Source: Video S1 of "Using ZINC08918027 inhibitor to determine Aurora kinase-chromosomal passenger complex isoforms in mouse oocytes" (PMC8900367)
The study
The authors treat mouse oocytes maturing in culture with ZINC08918027 (ZC), a compound designed to block binding of Aurora kinase B to its partner INCENP, and test what it does to Aurora kinase complexes and meiosis.

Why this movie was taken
To follow live oocytes from CD-1 mice after release from prophase I arrest. Left column: control; right column, labelled ZINC: ZC-treated (2.5 µM according to the text). Top row: fluorescence, with DNA in magenta (H2B-mCherry), microtubule organizing centers in white (EGFP-CDK5RAP2) and microtubules in green (SiR-tubulin dye). Bottom row: greyscale views that the paper does not describe, apparently transmitted light of the same oocytes. Confocal imaging used optical sections 2.5 µm apart, zoomed on the chromosome area. Frames are 10 min apart; the printed clock (h:min after release from arrest) runs from 00:30 to 14:00. Scale bars are drawn but their length is not given for the movie.

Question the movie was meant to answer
Does ZC affect how the spindle, its organizing centers and the chromosomes behave during oocyte maturation, and if so how and when?

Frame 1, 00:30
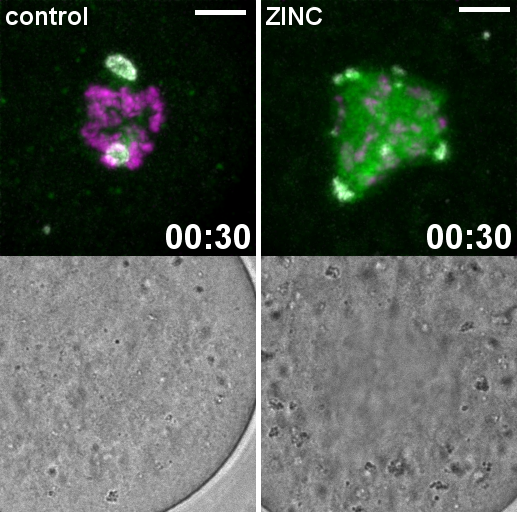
A mouse oocyte in meiosis I has no centrioles, so it builds its spindle from microtubule organizing centers (MTOCs), here marked by CDK5RAP2, and from microtubules nucleated around its chromosomes. From other work, MTOCs decondense through PLK1 and are stretched by dynein before nuclear envelope breakdown, then KIF11 breaks them up further afterwards (PMC4501430); Aurora A activates PLK1 for this (PMC8102010). They then sort to two poles while the bivalents align, before homologs separate and a polar body forms. In oocytes Aurora C largely replaces Aurora B beside INCENP in the chromosomal passenger complex (PMC8102010), which corrects kinetochore attachments and supports spindle assembly. ZC is meant to disrupt Aurora B–INCENP binding, so the movie asks which of these steps depends on it.

The control oocyte is at a very early stage. Its chromosomes are condensed in a nucleus-sized cluster, two large MTOCs remain compact, one beside the cluster and one overlapping it, and SiR-tubulin shows almost no spindle. No nuclear outline is evident, so the envelope is probably breaking down or just gone.

The ZC oocyte already has a dense microtubule mass around scattered chromosomes, drawn into corners where several smaller MTOCs sit, like a multipolar early spindle. This could reflect premature or abnormal assembly, but one oocyte that simply began maturing earlier would look similar, so the drug cannot yet be blamed.

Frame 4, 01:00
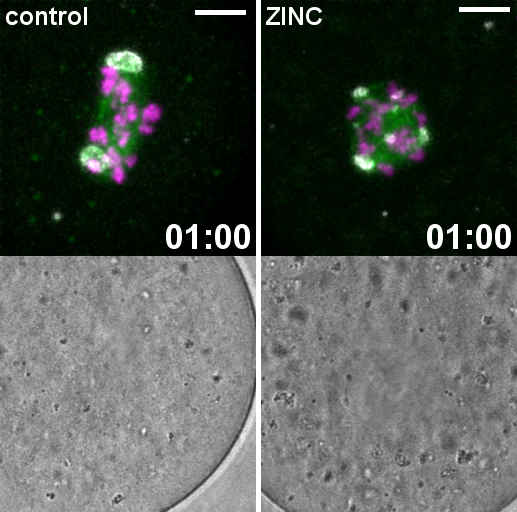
Both oocytes are now condensing their bivalents, but only the control is gaining microtubules. In the control, the chromosome cluster resolves into compact bodies and stretches into a column between the two MTOCs as faint microtubules appear among them. The MTOCs stay large and move nearly a quarter farther apart, and one flattens into a cap, probably pulled along the nuclear remnant or by its microtubules. This pair already outlines an axis, though not yet a true spindle.

The ZC oocyte is losing the array it started with. The tubulin-rich area shrinks by about 80% in half an hour and dims, carrying its corner MTOCs and its chromosomes inward together, so that compact chromosomes end up mostly around a small microtubule remnant. Because SiR-tubulin is a taxane-based probe whose signal is largely lost when microtubules depolymerize (PMC6994698), and because MTOCs held the corners of the mass, it was probably a genuine multipolar-like array now depolymerizing and contracting, rather than free tubulin clearing from the nuclear space. Whether ZC causes the loss, or some other stress on this oocyte, cannot be told yet.

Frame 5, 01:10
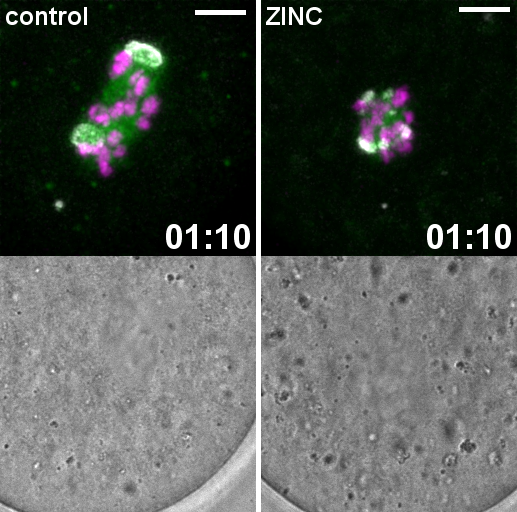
The control oocyte is adding microtubules around its bivalents faster than it is moving its MTOCs. SiR-tubulin now fills the space between the two large MTOCs more continuously, and individual bivalents are spread along it rather than aligned. The MTOCs have come no farther apart; the whole assembly has tilted, perhaps from uneven microtubule forces or simple oocyte rotation. The lower MTOC lies on the flank, with bivalents extending beyond it, so it is not yet a pole. Because chromosomes and tubulin thicken together, chromatin-driven nucleation probably contributes alongside the MTOCs.

The ZC oocyte keeps contracting: its bivalents crowd into a smaller cluster, its several MTOCs are drawn in with them, and the open microtubule core dwindles to small patches. Net depolymerization, or poor nucleation near chromosomes, now looks more likely than mere clearing of nuclear tubulin. Weakened Aurora B/C–INCENP activity could cause this, but early mouse oocytes also gather their chromosomes tightly before the microtubule ball grows, so regrowth over the next frames is the test.

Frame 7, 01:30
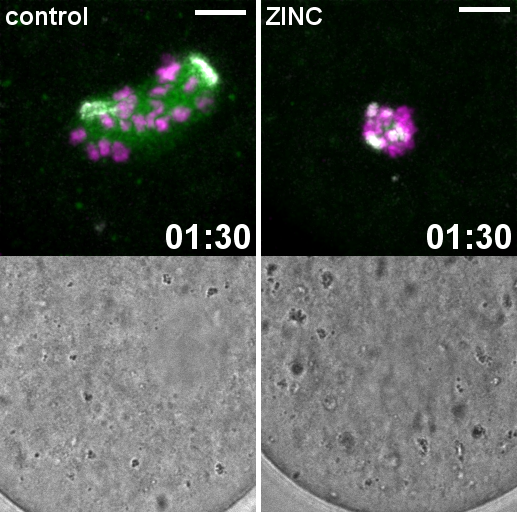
The control oocyte is now remodelling its MTOCs while its microtubules multiply. CDK5RAP2 at one end thins from a cap into a bright band across the pole. The other MTOC is still rounded at 01:20, then draws out and frays into the spindle by 01:30. In other mouse oocytes, PLK1 loosens MTOCs before motors stretch and fragment them, probably the process here. The MTOCs sit slightly farther apart, mostly gained by 01:20, though continued rotation could account for some of that. The tubulin mass broadens past the second MTOC, with several bivalents on that flank, so the ends remain unequal. Bivalents are scattered along the mass, not aligned.

The ZC oocyte fails the regrowth test so far: its bivalents pack into a smaller ball, its MTOCs stay as bright clumps within it, and little tubulin is distinguishable. Poor nucleation or stabilization remains likely, and weakened Aurora–INCENP function could explain it. A delay is still possible, and overlap may hide some microtubules.

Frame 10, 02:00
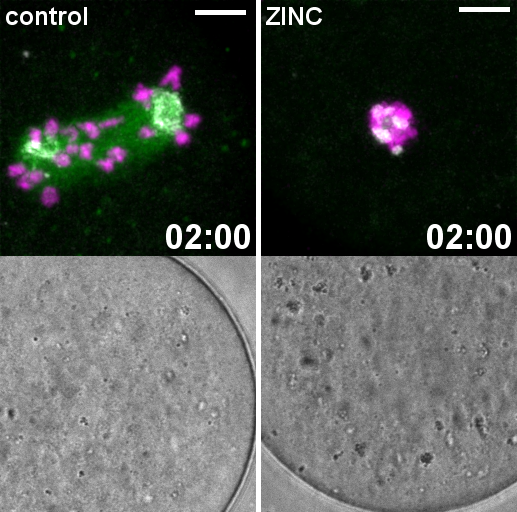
The control oocyte is now spreading its MTOC material across two broad poles as its microtubule mass elongates. At one pole, the compact CDK5RAP2 band gives way between 01:40 and 01:50 to a dimmer, mesh-like disc, as expected if the MTOC is loosening into fragments. A sheet turning from edge-on to face-on could look similar, so the earlier thinning to a band may also have been partly orientation. The other MTOC stays a narrow band until it frays at 02:00. The poles separate mainly by 01:50, probably by motor-driven sliding, although tilt affects their apparent distance. Bivalents ring one pole, crowd beyond the other and line the flanks, leaving the middle sparse: the spindle is elongating before congression.

The ZC oocyte still does not rebuild a microtubule array. Its bivalents tighten slightly around compact MTOCs. One MTOC that protruded from the ball is pulled into it, while another emerges at the opposite edge at 01:50 and sits just outside by 02:00, so the MTOCs are being squeezed together without all being held. The widening contrast with the control favours impaired assembly, though delayed maturation remains possible.

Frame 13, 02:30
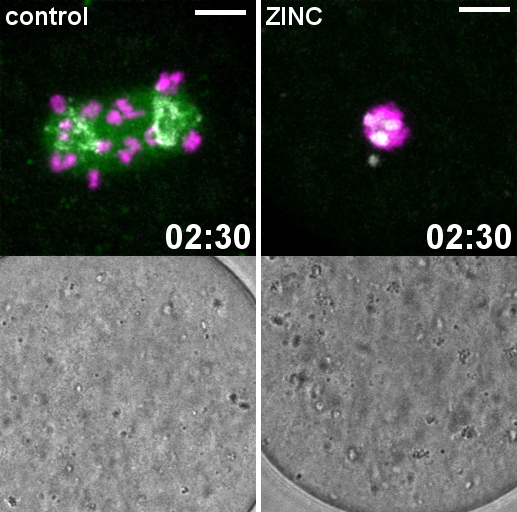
The control oocyte is still breaking up its MTOCs, now mainly at the second pole, where the compact CDK5RAP2 band opens step by step into a broad mesh of strands and small fragments by 02:30. The first pole was already mesh-like and changes less, shedding only a few specks on its outer side. The two bodies of MTOC material now lie about a third closer together, yet the microtubule array itself is only about a tenth shorter and slightly wider, and its middle gains roughly a fifth in SiR-tubulin signal. MTOC fragments are therefore probably spreading inward along an array that is filling out, not simply riding on shortening poles, although tilt toward the viewing axis would also bring the ends closer and the earlier elongation may have been partly orientation. Bivalents still surround both ends, with a few in between and no equatorial plate.

In the ZC oocyte, bivalents stay packed in a ball around most MTOCs, and the core gap closes. The MTOC that emerged at its edge drifts steadily away. Without visible microtubules, it probably lacks a firm tether, though rotation could exaggerate the gap.

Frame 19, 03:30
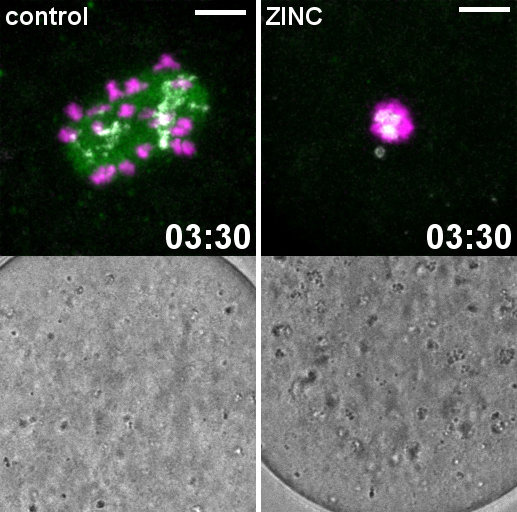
The control oocyte is broadening its microtubule mass and moving its bivalents to the surface. The middle of the array widens by about a tenth without a lasting gain in SiR-tubulin brightness, while most bivalents leave the interior and from about 03:00 line the flanks and ends. In other mouse oocytes, chromosomes similarly congress along the spindle surface toward a belt at the future equator (PMC12457643). MTOC remodelling continues: the mesh at one end opens between 03:00 and 03:10, then becomes an irregular band across the mass, while fragments at the other gather into short interior strands. Motors probably redistribute them along microtubules, though some may lie above or below the mass. My earlier "poles" and "elongation before congression" were premature: this is still an early array whose MTOCs have not settled at its ends.

The ZC oocyte remains stalled, its bivalent ball slightly tighter around the MTOCs and without visible microtubules, although tubulin hidden among the chromosomes could look like CDK5RAP2 in the merged image. The outlying MTOC stops drifting away and shifts with the ball, which weakens my untethered reading. An hour without regrowth makes a brief delay less likely.

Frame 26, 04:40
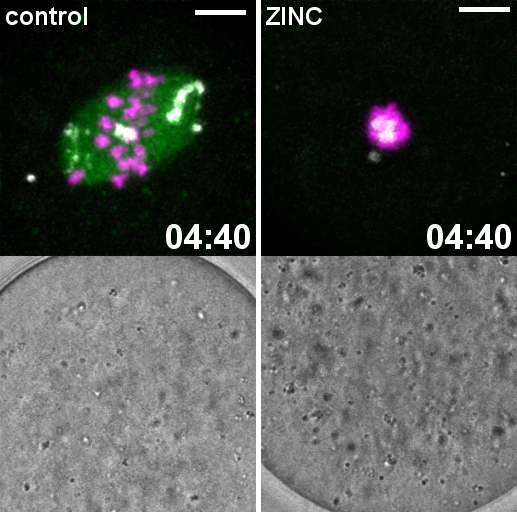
The control oocyte is now becoming bipolar and congressing its bivalents. Its MTOCs still cross the microtubule mass at 03:50. By 04:10 CDK5RAP2 marks both ends, as a curved strand at one and scattered foci at the other. Bivalents clear most of the polar regions, gathering into a loose equatorial belt by 04:30, though one lags near a pole. Overall length barely changes, so this is mainly sorting within an existing array, probably by kinesin-5 sliding and emerging kinetochore attachments. Sorting is incomplete: a clump condenses among the bivalents by 04:20, and its link to the polar strand is gone by 04:30. A separate cytoplasmic MTOC brightens and nears the sparser pole, perhaps drawn in by microtubules, though a change in depth could contribute.

The ZC oocyte keeps its bivalent ball, enclosed MTOCs and outlier without detectable microtubules, but its cytoplasm is changing. Granules that shuffled every 10 min until about 03:00 now increasingly hold their places from frame to frame, while the control's keep moving. Active mixing is therefore dying down, perhaps because actin dynamics, microtubules or energy supply is failing. Its early SiR-tubulin signal argues against failed dye entry, so the stall looks like failed spindle assembly, possibly in an oocyte that is becoming unwell.

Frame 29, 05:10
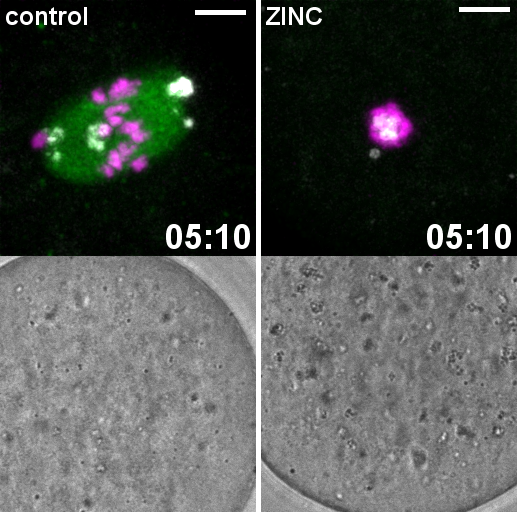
The control oocyte is now gathering its MTOC material at the spindle poles while its bivalents hold a loose equatorial belt. At one pole the curved CDK5RAP2 strand hooks, rounds up by 05:00 and compacts into a clump by 05:10. At the other, scattered foci merge into two looser clusters. Dynein-type motors probably pull this material together along microtubules, though a turning strand could also look shorter. Overall spindle length barely changes, so this is mostly pole sorting. The MTOC clump among the bivalents opens into a mesh and shifts to the sparser-pole side of the belt, perhaps being sorted poleward. One bivalent stays at that pole and ends up beyond its MTOCs, so it probably lacks a balanced attachment to both poles. The cytoplasmic MTOC dims and vanishes by 05:00 without nearing the spindle, which weakens my idea that it was being drawn in; leaving the imaged depth is likelier.

The ZC oocyte keeps its bivalent ball, enclosed MTOCs and outlier essentially unchanged and without detectable microtubules, and its granules now barely move between frames. In other mouse oocytes, disturbed glucose metabolism slows cytoplasmic streaming and leaves chromosomes aggregated (PMC3747264), so a general decline could accompany, or even underlie, the failed spindle.

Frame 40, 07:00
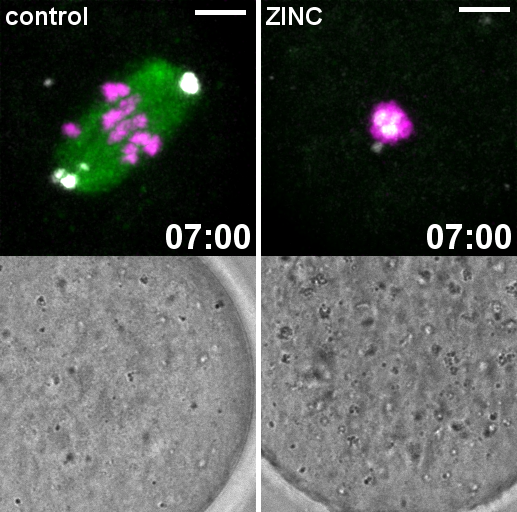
The control oocyte sorts its last stray MTOC material to a pole and brings most bivalents to a metaphase-like plate. The MTOC mesh beside the belt travels down the spindle, lies most of the way to the nearer pole by 05:40 and joins the CDK5RAP2 at its rim by 05:50, which shows poleward sorting directly. Material then compacts at both poles, though small foci linger at one. The plate is narrowest at 05:50, spreads by 06:20 as the spindle looks shorter, and partly regathers as the spindle lengthens and narrows. Tilt probably explains some of this, but imperfectly balanced kinetochore attachments could also let bivalents wander. The stray bivalent leaves the pole tip and moves along the spindle's outer flank, ending nearer the equator but still outside the plate. It is probably congressing late along the spindle surface, perhaps by kinetochore motors, although spindle rotation contributes to its changed position. No homologs have separated.

The ZC oocyte remains stalled: bivalents still enclose MTOCs without detectable microtubules, and the outlier shows no clear net movement. Its granules stay almost fixed and, after about 06:00, draw slightly closer together, so the oocyte is probably beginning to shrink.

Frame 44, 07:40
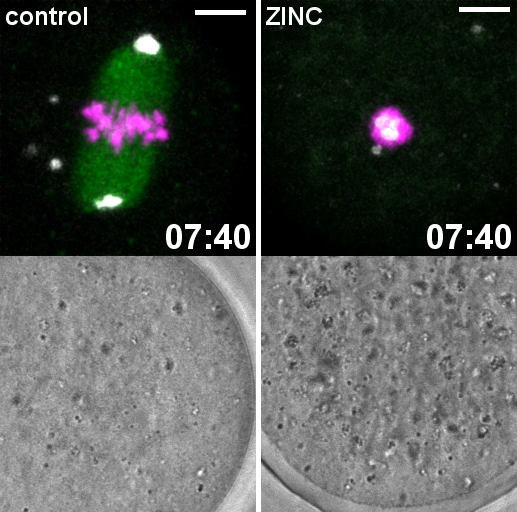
The control oocyte is completing congression. Its stray bivalent is no longer separate by 07:10, supporting late congression along the spindle surface, and the loose plate tightens across the equator by 07:40. Most bivalents have probably gained balanced attachments, and none has separated its homologs.

The spindle stays about the same length while its axis turns steadily by roughly 35–40°. Cytoplasmic MTOCs do not visibly turn with it at first, so the spindle is probably rotating within the oocyte rather than with it, perhaps through actin or cytoplasmic microtubules.

At the pole with lingering foci, CDK5RAP2 consolidates into one compact bar by 07:20. One focus stays nearly in place as the pole swings away, ending off the flank by 07:40. It was probably weakly attached, or a cytoplasmic MTOC that merely overlapped the pole, so not every nearby focus was being sorted in.

The ZC oocyte has no detectable spindle and the same bivalent ball, but the cell itself is contracting. Its granules draw together and its surface pulls away from the zona, so a clear perivitelline gap appears from about 07:20–07:30. Volume loss in an oocyte with almost no cytoplasmic movement points to failing cell health rather than a simple meiotic arrest.

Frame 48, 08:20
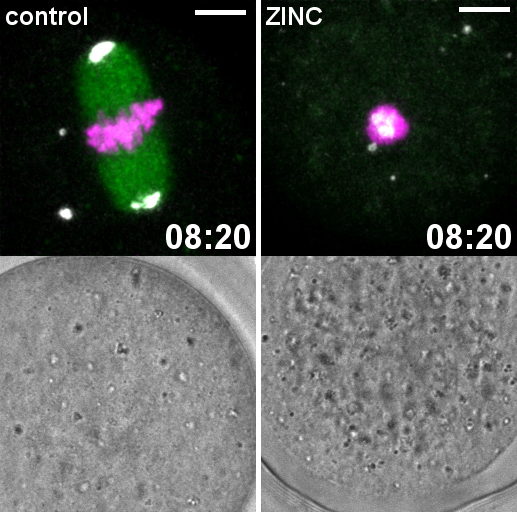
The control oocyte is probably moving its metaphase-like spindle toward the cortex as well as turning it. The oocyte edge progressively closes in around one pole, while cytoplasmic MTOCs on the spindle's flank fall behind, away from that pole. In other mouse oocytes, actin drives this migration so that the later division is asymmetric; some rolling of the whole oocyte could contribute here. The spindle swings another 30° or so at nearly constant length, and the line between the two MTOCs hardly turns, which supports rotation within the cytoplasm.

The plate turns with the spindle, but from 08:00 bivalents at one edge sit closer to the cortex-facing pole, then pack closer to the rest by 08:20. Their kinetochore forces are probably still being balanced. Homologs remain together, and both poles keep focused MTOCs.

The ZC oocyte finishes its contraction by about 08:00, with its granules roughly a tenth closer together than at 07:00 and a wide gap beneath the zona. The ball and its enclosed MTOCs do not change, and a distant cytoplasmic CDK5RAP2 focus keeps its place while others come and go as the imaged depth shifts. No microtubule array forms.

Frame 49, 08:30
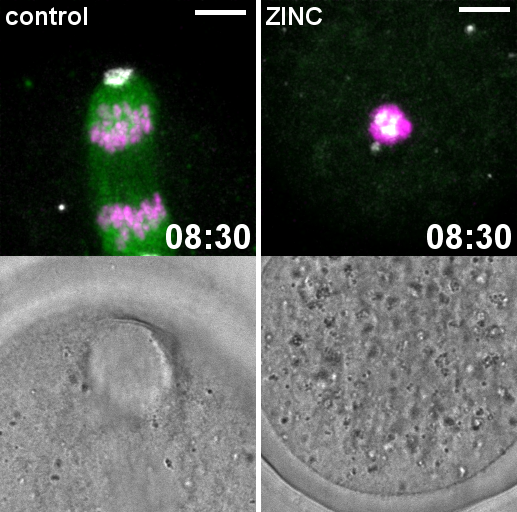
The control oocyte has entered anaphase I and is separating its homologs. Within one 10-min interval the plate becomes two chromosome sets, with none left visibly lagging between them. The last uneven attachments were therefore good enough to satisfy the checkpoint, and separase has probably cleaved cohesin along the chromosome arms. Each set lies closer to its pole, while the pole-to-pole distance grows by at least 15% even though the field cuts off the inner pole. Poleward pulling and spindle elongation are thus both contributing. SiR-tubulin thins between the sets as the midzone forms, and the outer pole's CDK5RAP2 loosens into a mesh.

That pole now lies just beneath the cortex, supporting migration. A rounded, organelle-poor domain there encloses the outer chromosomes, probably the beginning of a polar body; no cleavage furrow has clearly closed.

The ZC oocyte keeps its bivalent ball and MTOCs together without a detectable spindle. Unattached kinetochores could be holding its checkpoint on, but its shrunken body and still cytoplasm mean that missing anaphase need not reflect a checkpoint at all.

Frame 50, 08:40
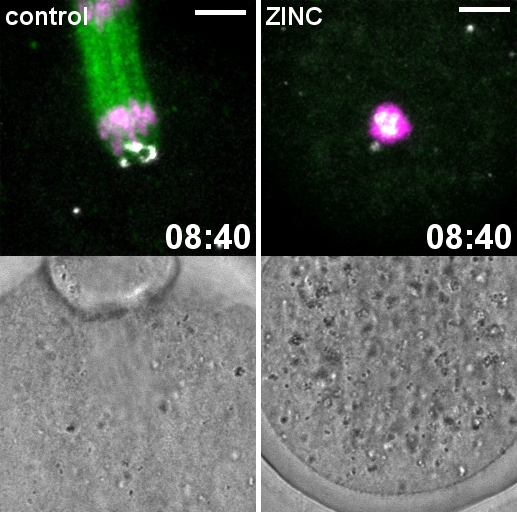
The control oocyte is in late anaphase I and pushing out its first polar body, which confirms the earlier reading of the rounded cortical domain. That domain now bulges past the oocyte surface, with a sharp boundary at its base, and contains the outer homologs. The two chromosome sets are at least 20–25% farther apart, although the view is recentred on the inner set and cuts off the outer one.

SiR-tubulin brightens and becomes streaked between the sets while fading from the inner half-spindle. Shortening kinetochore fibres probably draw homologs close to the inner MTOCs, while sliding midzone microtubules drive elongation. The midzone crosses the polar body's base barely narrowed, so an actomyosin furrow is probably forming but cytokinesis is unfinished. The inner pole's CDK5RAP2 forms an open, ring-like set of clumps, perhaps as pole-focusing forces relax.

The ZC oocyte shows no detectable spindle, homolog separation or polar body in view, and its cytoplasm is virtually frozen, with every granule in the same place as 10 min earlier.

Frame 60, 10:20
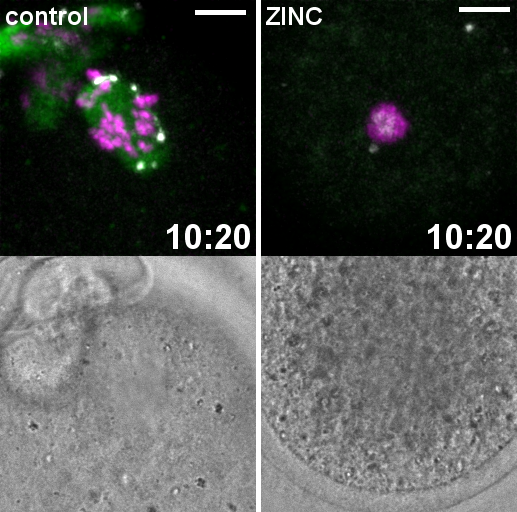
The control oocyte is finishing meiosis I and going straight into building a meiosis II spindle. From 09:00 the furrow squeezes the midzone microtubules from a broad bundle into a tapering stalk, then a thin bridge by 10:00 that is no longer visible at 10:20. This suggests cytokinesis is nearly complete, though abscission cannot be resolved. The polar body looks lobed, its homologs scattered.

CDK5RAP2 clumps move early from the old pole to surround the retained chromosomes, with one facing the midzone by 09:10. The tight chromosome mass opens between 09:50 and 10:00 around a new microtubule ball, which becomes a barrel with MTOCs at both ends and along one flank by 10:20. No decondensed nucleus appears, so CDK1 activity has probably risen again. The chromosomes are not yet aligned.

The ZC oocyte probably dies here. Between 09:50 and 10:00 its cytoplasm turns abruptly from smooth with discrete granules to coarsely granular and darker, and does not recover. The CDK5RAP2 signal of the enclosed MTOCs falls by more than half by 10:20, and that of the outlying MTOC by roughly half. The large granules stay where they were, so this is not a shift in focus. Loss of membrane integrity with leakage or breakdown of proteins would explain it, following the earlier freezing and shrinkage.

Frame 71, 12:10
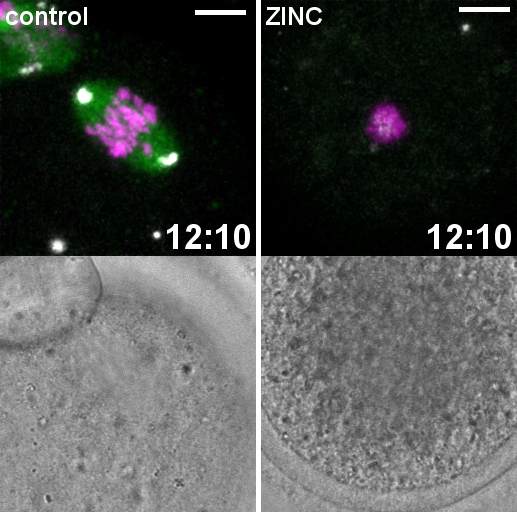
The control oocyte completes a bipolar meiosis II spindle and congresses most of its chromosomes, now pairs of sister chromatids, in about an hour, much faster than in meiosis I. CDK5RAP2 foci at the ends and flank gather into two clumps by 10:40 and sit at opposite poles by 11:00, while chromosomes still line the spindle surface. Over the next 50 min the poles move about three quarters farther apart while the whole array lengthens by roughly a third, so MTOCs are moving outward to the ends as well as being pushed apart, probably by kinesin-5 sliding, with some change in tilt. Chromosomes leave the polar regions for a broad equatorial belt. One beyond the pole is no longer separate by 11:10, probably captured. The belt stays loose, with a straggler at 12:10, so attachments may still be correcting. The polar body's lobes consolidate behind a smooth boundary, supporting completed cytokinesis.

The ZC oocyte looks dead rather than arrested. Its coarse, dark cytoplasm hardly changes, its granules stay fixed, and the chromosome ball persists with CDK5RAP2 dimmed in both the enclosed and the adjacent MTOCs. A distant focus dims less and keeps its place, as expected in immobile cytoplasm. From this point, its lack of a spindle says nothing more about meiosis.

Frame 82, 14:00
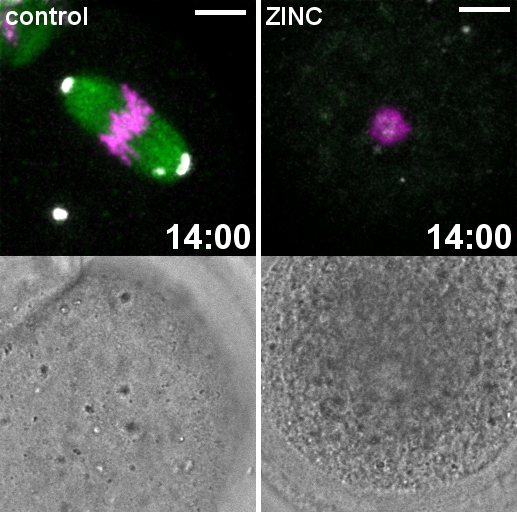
The control oocyte completes congression and settles into a metaphase II-like state. By 12:30 the loose belt, straggler included, condenses into an equatorial plate as the poles move about a quarter farther apart, although some of that gain may be tilt. Length then barely changes. A chromosome slightly off the plate at 13:20 rejoins it by 13:40, so attachments are still being adjusted. The spindle swings 25–30° by 12:30 and back after 13:20, remaining near the cortex. Sister chromatids stay together, consistent with the normal arrest awaiting fertilization, which in other work is maintained by EMI2. A cytoplasmic CDK5RAP2 focus lies off one pole from 13:30 to 13:50 and overlaps the spindle beside that pole at 14:00, so a cytoplasmic MTOC is probably being captured, though overlap at different depths is possible.

The ZC oocyte ends as a coarse, apparently dead cell with chromosomes still balled around dim MTOCs. Its microtubule loss came hours before the visible decline, so it cannot be dismissed as a consequence of death, but early toxicity could underlie both. Oocytes lacking Aurora B and C can still complete meiosis because Aurora A substitutes, and oocytes lacking Aurora A still build monopolar or short spindles (PMC8102010). Near-total microtubule loss is therefore more severe than either, suggesting a broader kinase block or an unrelated toxic effect.

